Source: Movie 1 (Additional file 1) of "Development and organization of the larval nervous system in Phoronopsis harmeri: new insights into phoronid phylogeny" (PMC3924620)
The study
The authors describe the nervous system of planktonic larvae (actinotrochs) of the marine worm Phoronopsis harmeri at several stages, using antibody staining, confocal and electron microscopy. Larvae were netted in Vostok Bay, Sea of Japan, and reared at 1 to 3°C.

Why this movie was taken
It adds live behaviour to the anatomy. It shows one competent larva (the stage ready to settle) with a piece of an adult P. harmeri tube offered as substratum; the caption calls this piece "the white stone". The caption places it to the left, but in the first frame a small white object is at upper right, so its identity there is unsure. No stain or marker is described; colours appear natural. Competent larvae are about 1.5 mm long, with a hood (preoral lobe), 24 tentacles, a trunk ending in a ciliated ring (telotroch), and red blood masses. Single panel, described as time-lapse; many frames are repeats. Interval, duration and scale are not given.

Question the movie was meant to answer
How does a competent larva behave near a piece of adult tube, and does its body or hood change shape or position?

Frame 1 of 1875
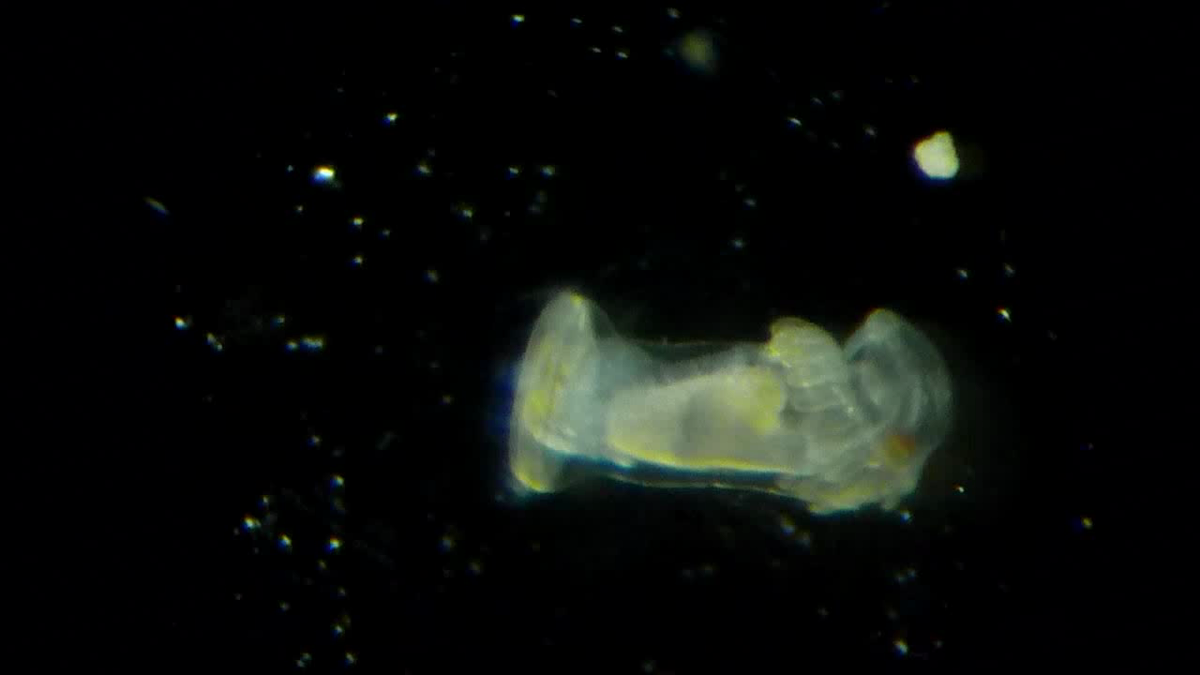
This actinotroch is a swimming phoronid larva that already carries parts of its juvenile body. In actinotrochs generally, telotroch cilia at the rear drive swimming, while the ciliated tentacles behind the hood collect food. The hood covers the mouth and carries the apical organ, and in competent larvae often a second, frontal sensory organ, so it is a likely site for sensing substratum. Muscles beneath the thin body wall can lift or bend the hood and shorten the trunk. At metamorphosis, known from other work, a metasomal sac everts from the trunk to become the adult body, drawing the gut into a U.

The test is whether a piece of adult tube, a possible cue that adults live nearby, changes this larva's posture or position.

For now the larva is still fully larval: the trunk is extended, the broad telotroch flares at one end, and the hood arches over bunched tentacles at the other. The dense tissue through the transparent wall is probably mostly stomach, perhaps with the packed metasomal sac, which has not everted. The coloured spot near the hood is probably a blood mass of haemoglobin-bearing cells. The larva is not touching the compact pale object off its hood end, which may be the tube piece. One frame cannot show ciliary beating or any response.

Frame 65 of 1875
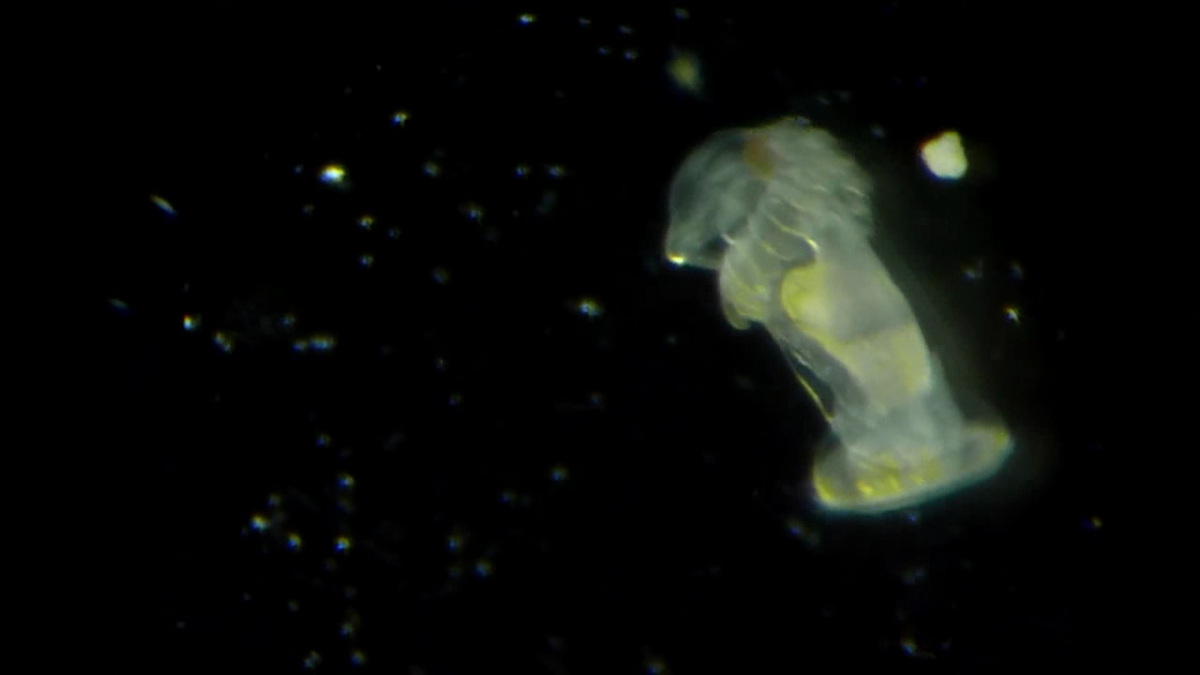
The larva is actively swimming in a tight turn, swinging its hood end through more than a right angle toward the side where the hood opens, which is its ventral side. The turn is smooth and nearly steady, and the telotroch sweeps around behind while the surrounding particles hardly shift, so the larva is moving itself rather than being carried by the water. The telotroch cilia probably supply the thrust. Uneven beating around the ring, or slight ventral flexion of the trunk by its muscles, could steer it; the trunk is mildly curved partway through the turn, but the beat is not resolved.

The hood's back passes close to the pale object, then the larva keeps turning and faces away without pausing. The object does not move, so this pass shows no clear contact or attraction. The hood edge now stands clear of the tentacles, though part of that may be the changed view. The trunk remains extended and no metasomal sac has everted, so metamorphosis has not visibly begun.

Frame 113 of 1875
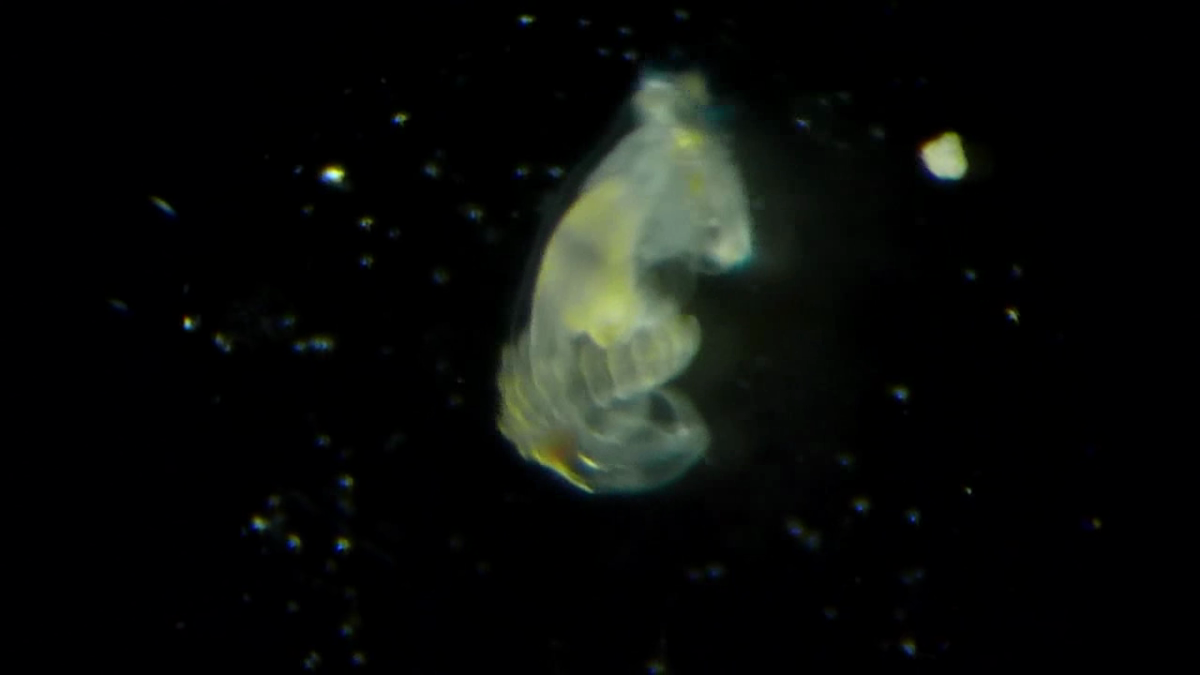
The larva keeps turning toward its ventral side but now also folds its trunk, so muscle is clearly changing its body shape. It swings through well over a right angle. The trunk is nearly straight at first, then its back bows outward and its ventral wall creases, bringing the telotroch rim toward the tentacles. Because the turn was already under way before this bend deepened, flexion cannot be its only cause. Telotroch cilia probably keep pushing while ventral longitudinal muscles shorten against the fluid-filled body cavity, tightening the turn.

The hood stays arched over the tentacles, with no clear lifting of its own. Partway round, the rear end passes close to the pale object, which does not move, and the larva swings on without pausing. Bending could be part of exploration, but ordinary steering explains it equally well. The small projection behind the telotroch is probably the anal end seen from the side. No metasomal sac has everted, so this is not visible metamorphosis.

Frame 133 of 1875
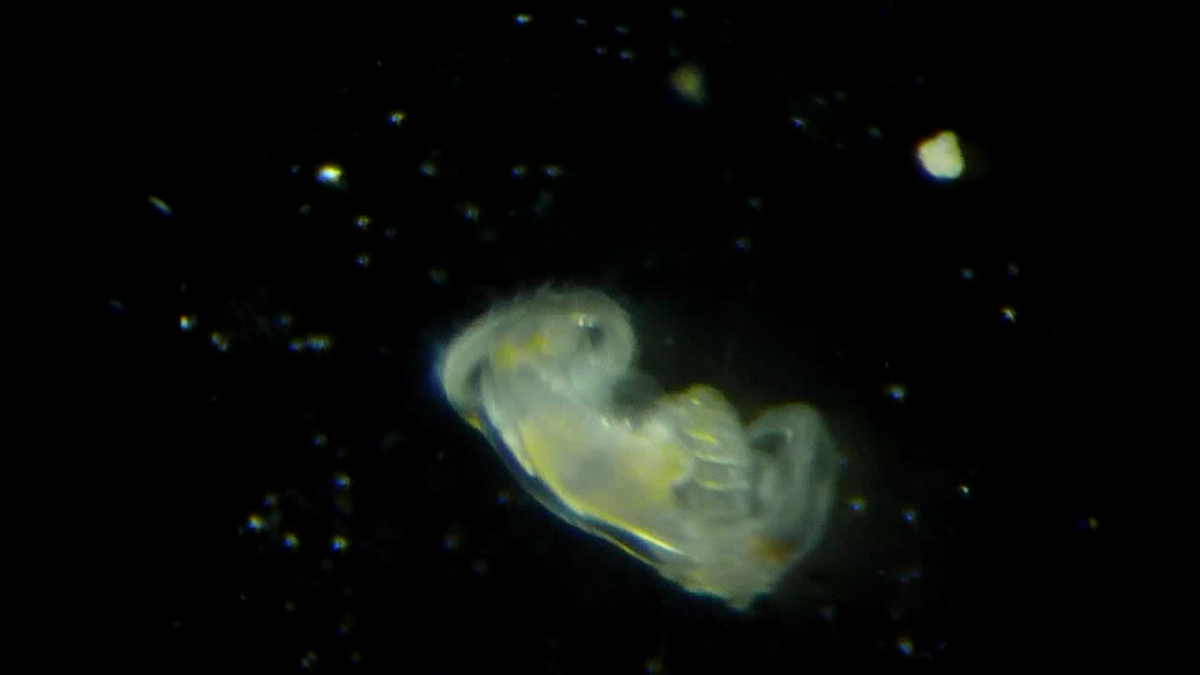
The larva carries its folded posture through another quarter-turn or so toward its ventral side, swimming away from the pale object as it goes. Trunk and telotroch rotate together by similar amounts, so the ventral muscles are probably holding the bend rather than deepening it, while ciliary thrust drives the body around and headfirst along a curved path. The telotroch's outer rim now shows a fine fringe, consistent with its long swimming cilia, though individual beats cannot be followed.

The changed view also corrects my last note: the projection I called the anal end is probably the dorsal edge of the telotroch seen side-on, beside a separate particle that stays put as the larva leaves.

The hood keeps about the same length and distance from the tentacles, so it has not clearly lifted. With no contact with the object and no everted metasomal sac, this remains active turning, not demonstrated settlement behaviour.

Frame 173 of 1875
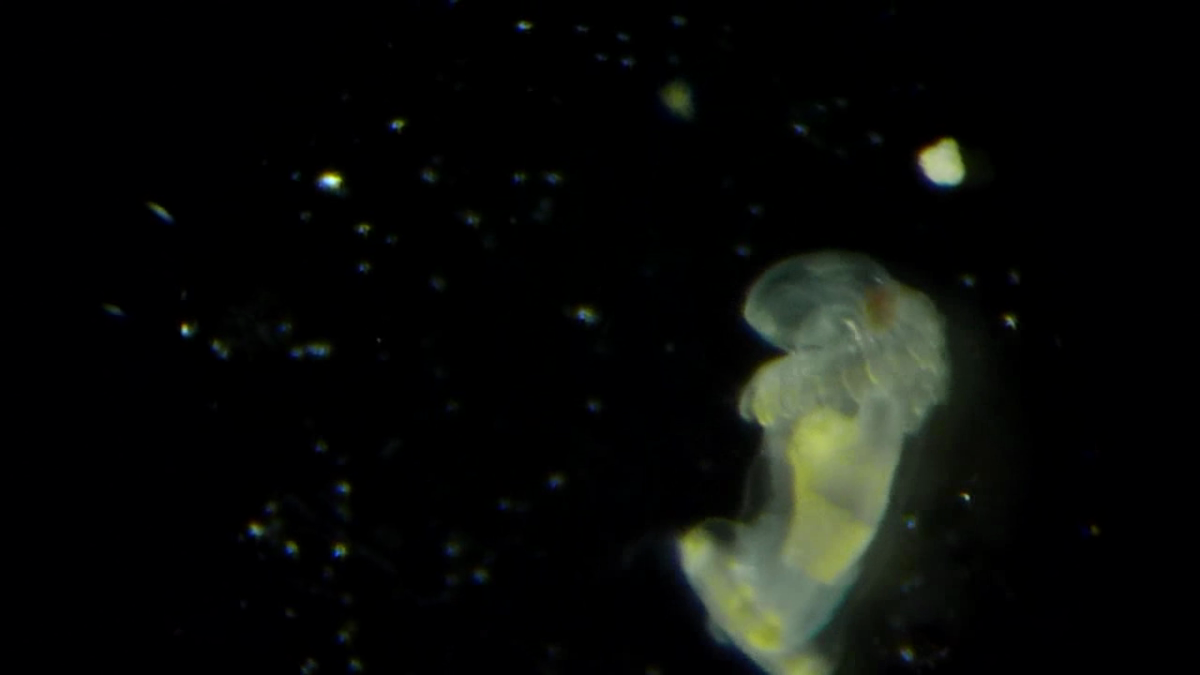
The larva unfolds its trunk and then partly flexes it again, all while still turning toward its ventral side. The telotroch first swings back away from the tentacles, and the space between its rim and the stomach opens out. A thin, transparent ventral wall now spans the former crease. The ventral muscles have probably relaxed, with pressure in the fluid-filled trunk and dorsal muscle pull restoring length. The larva goes on turning while nearly straight, so a deep fold is not needed for steering. Uneven ciliary thrust, perhaps with the hood acting as a rudder, would explain this. Later the rear of the trunk tilts ventrally again, more weakly than before.

The row of tentacles and the blood mass come into fuller view, suggesting a slight roll. The hood stays roughly at right angles to the trunk. Its top approaches the pale object without touching it, and its opening faces away, so nothing yet separates exploration from repeated circling.

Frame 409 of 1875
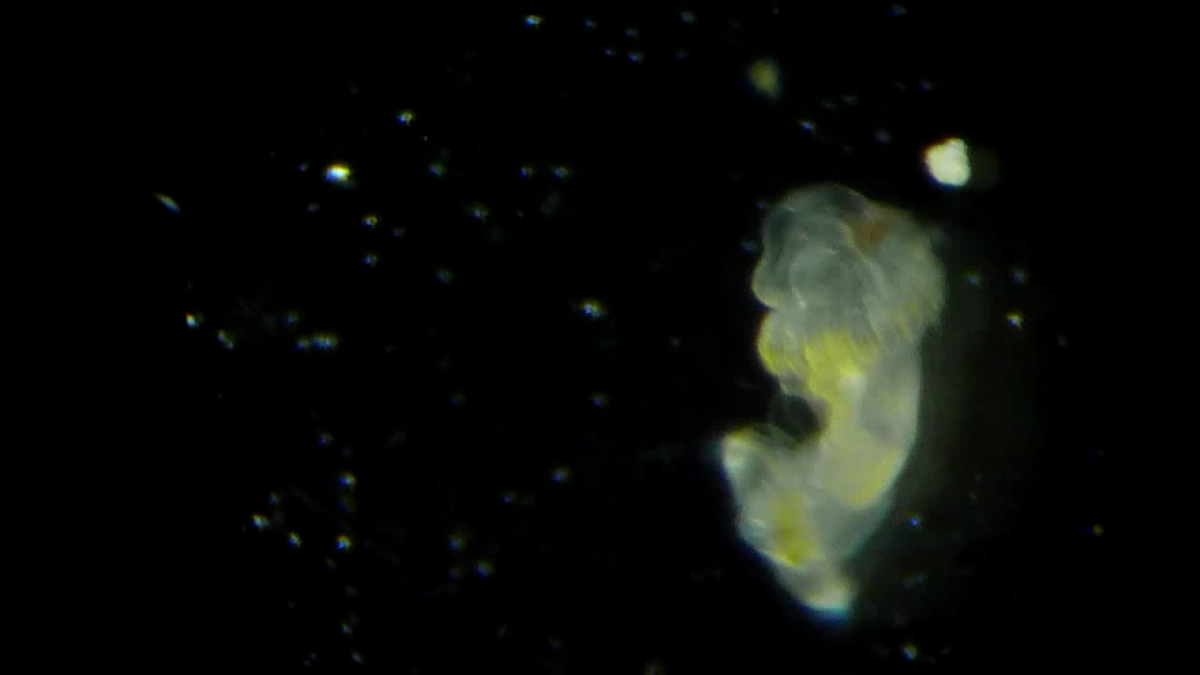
The larva is circling on the spot: it completes about two full turns toward its ventral side without leaving the area, which favours repetitive turning over a directed search. The telotroch probably still drives this. Just outside the circle, a loose fleck drifts steadily opposite to the larva's heading as it passes, as expected if the cilia throw water backward, while most other particles stay put.

The trunk straightens, folds, straightens and folds again as turning continues, so ventral muscles seem to contract in bouts superimposed on ciliary swimming. These bends bring the telotroch toward the tentacles but do not last.

The larva also rolls partly about its long axis, showing more of the hood's underside and the telotroch as an open ring. The hood sits closer over the tentacles and its edge looks more folded; muscles may be lowering it, but the roll could produce the same appearance. The telotroch and back pass near the pale object without visible contact, and no metasomal sac has everted.

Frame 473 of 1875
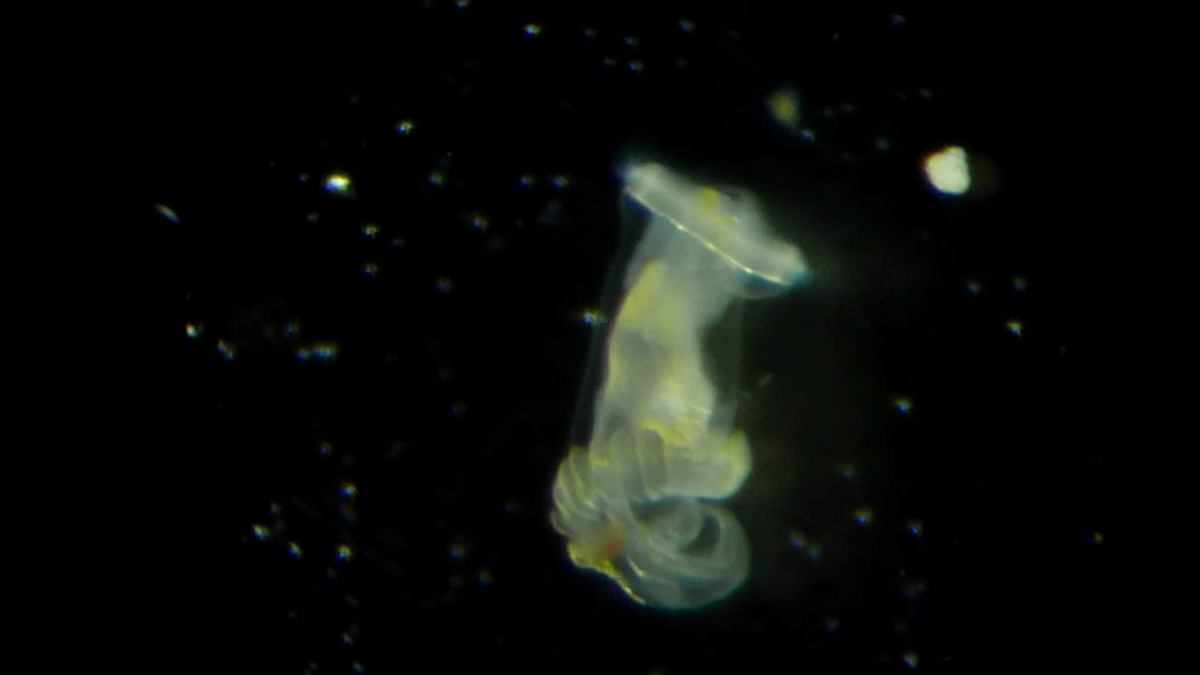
The larva unfolds its trunk while making about another half-turn toward its ventral side, so circling again continues without a deep fold. The recovery is gradual. The telotroch swings back from the tentacles, and the slack ventral wall shows fine wrinkles before being drawn smooth. Wrinkling suggests the wall buckles when ventral muscles shorten the trunk; coelomic fluid pressure, perhaps with dorsal muscle pull, probably stretches it again once they relax. The transparent wall then stands well clear of the dense inner tissue, showing how roomy the fluid-filled trunk is.

The telotroch brushes past the loose fleck, which shifts opposite to the ring's travel, again consistent with ciliary flow. It also passes very close to the pale object, which stays put, and the larva does not pause.

In side view a space reappears between the curled hood and the tentacles, so any lowering was temporary, or the earlier appearance came from roll. No metasomal sac has everted.

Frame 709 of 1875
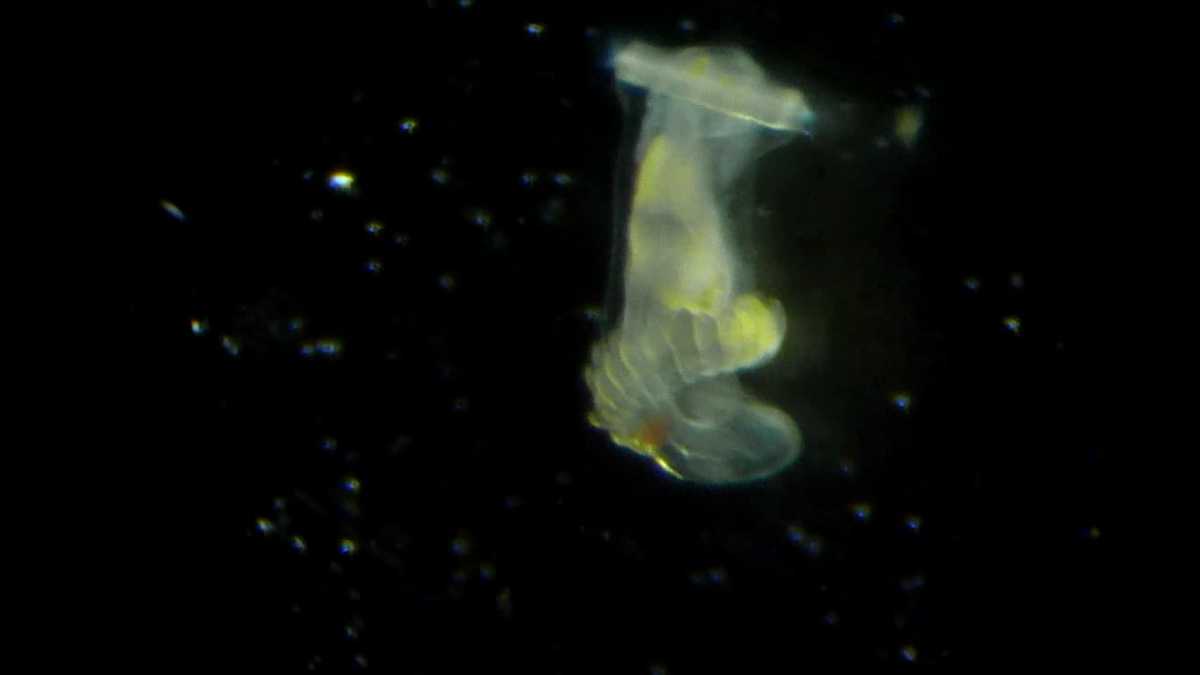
The larva picks up the pale object and carries it about half a body length, the first clear handling of it. It makes about one full ventral turn on a wider loop that brings it in hood first. As it nears the object its turning slows to about a third while it keeps swimming forward, so its path straightens. The hood margin meets the object, which slips into the gap between hood and tentacles and then against the tentacle tips.

The tentacles then cover it, but a bright lump shining through their tips travels with them through a further half-turn or nearly so, while the surrounding particles stay put. By the end it lies about half a body length from its original spot. Ciliary currents or tentacle muscles could hold it. In phoronid larvae generally, hood muscles generate suction for food capture (PMC3658900), so this may be feeding-type handling rather than testing of a substratum.

The hood uncurls before the encounter, so that is not clearly a response. The trunk bends afterward, then straightens. No metasomal sac has everted.

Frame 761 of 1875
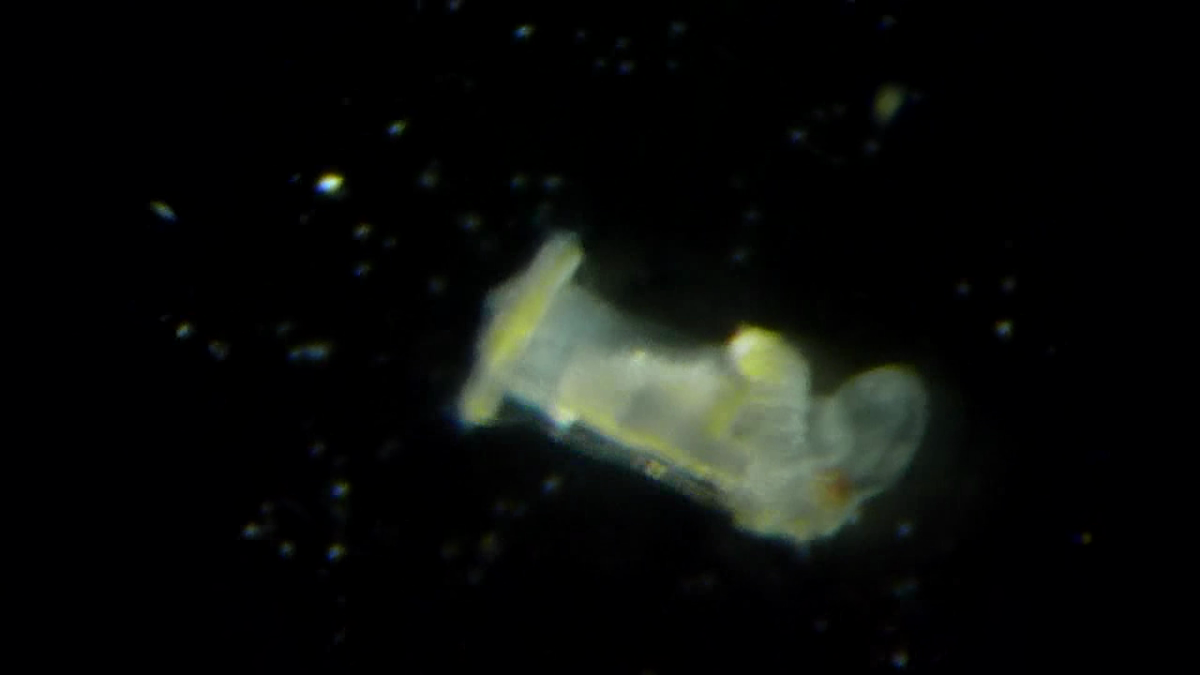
The larva pivots about 70 degrees toward its ventral side with the pale object at its tentacle tips, so it stays with the object after carrying it. The bright lump at the tips hardly moves among the particles now. Head and telotroch swing around it, and near the end a white corner of the object emerges from the tips on the side facing the trunk. Tentacles could hold it there, or it may simply have come to rest at the centre of the turn.

The trunk does not fold. The telotroch stays nearly square to it, and the distance from telotroch to blood mass barely changes. This strengthens the view that uneven ciliary thrust is enough for steering, with the bent hood perhaps acting as a rudder, and that folding is a separate muscular act. The loose fleck behind the larva drifts opposite to its heading, then slows as the telotroch moves off, as expected of a ciliary wake.

The hood keeps roughly its right-angle posture, so its rounder face suggests a slight roll rather than lifting. No metasomal sac has everted.

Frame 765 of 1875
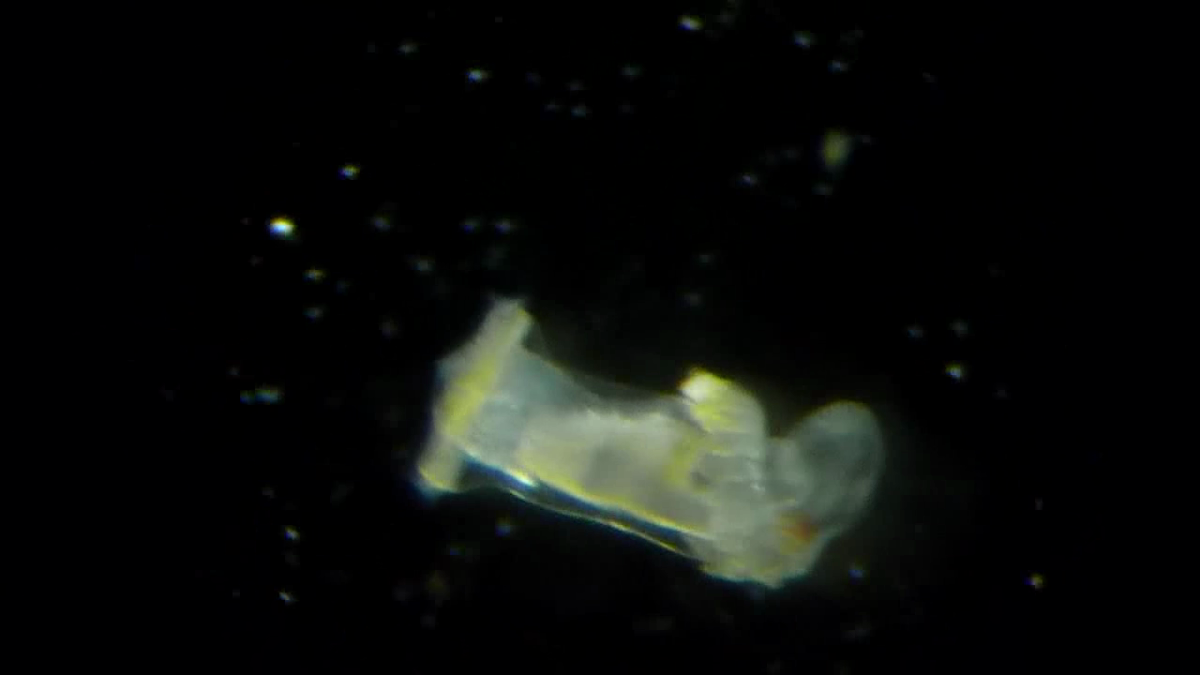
The larva keeps turning only slightly toward its ventral side, by a few degrees, with its trunk extended and the pale object still at its tentacle tips, now showing a little more of its white surface. Most of the larva's apparent displacement is not swimming: the surrounding particles shift by nearly the same amount and in the same direction, so the dish or camera was moved. Against those particles, the telotroch swings a little dorsally while the head advances slightly, which fits continued ciliary thrust with no new fold.

The trunk's construction is easier to read now because the picture is sharper, so the clearer gap should not be taken as swelling. The dorsal body wall is a thin sheet separated from the dense inner tissue by a clear, probably coelomic space, and a similarly thin wall spans the ventral side. This supports the idea that fluid pressure acts against the wall muscles to restore length after bending.

The hood and tentacles hold their posture, and no metasomal sac has everted.

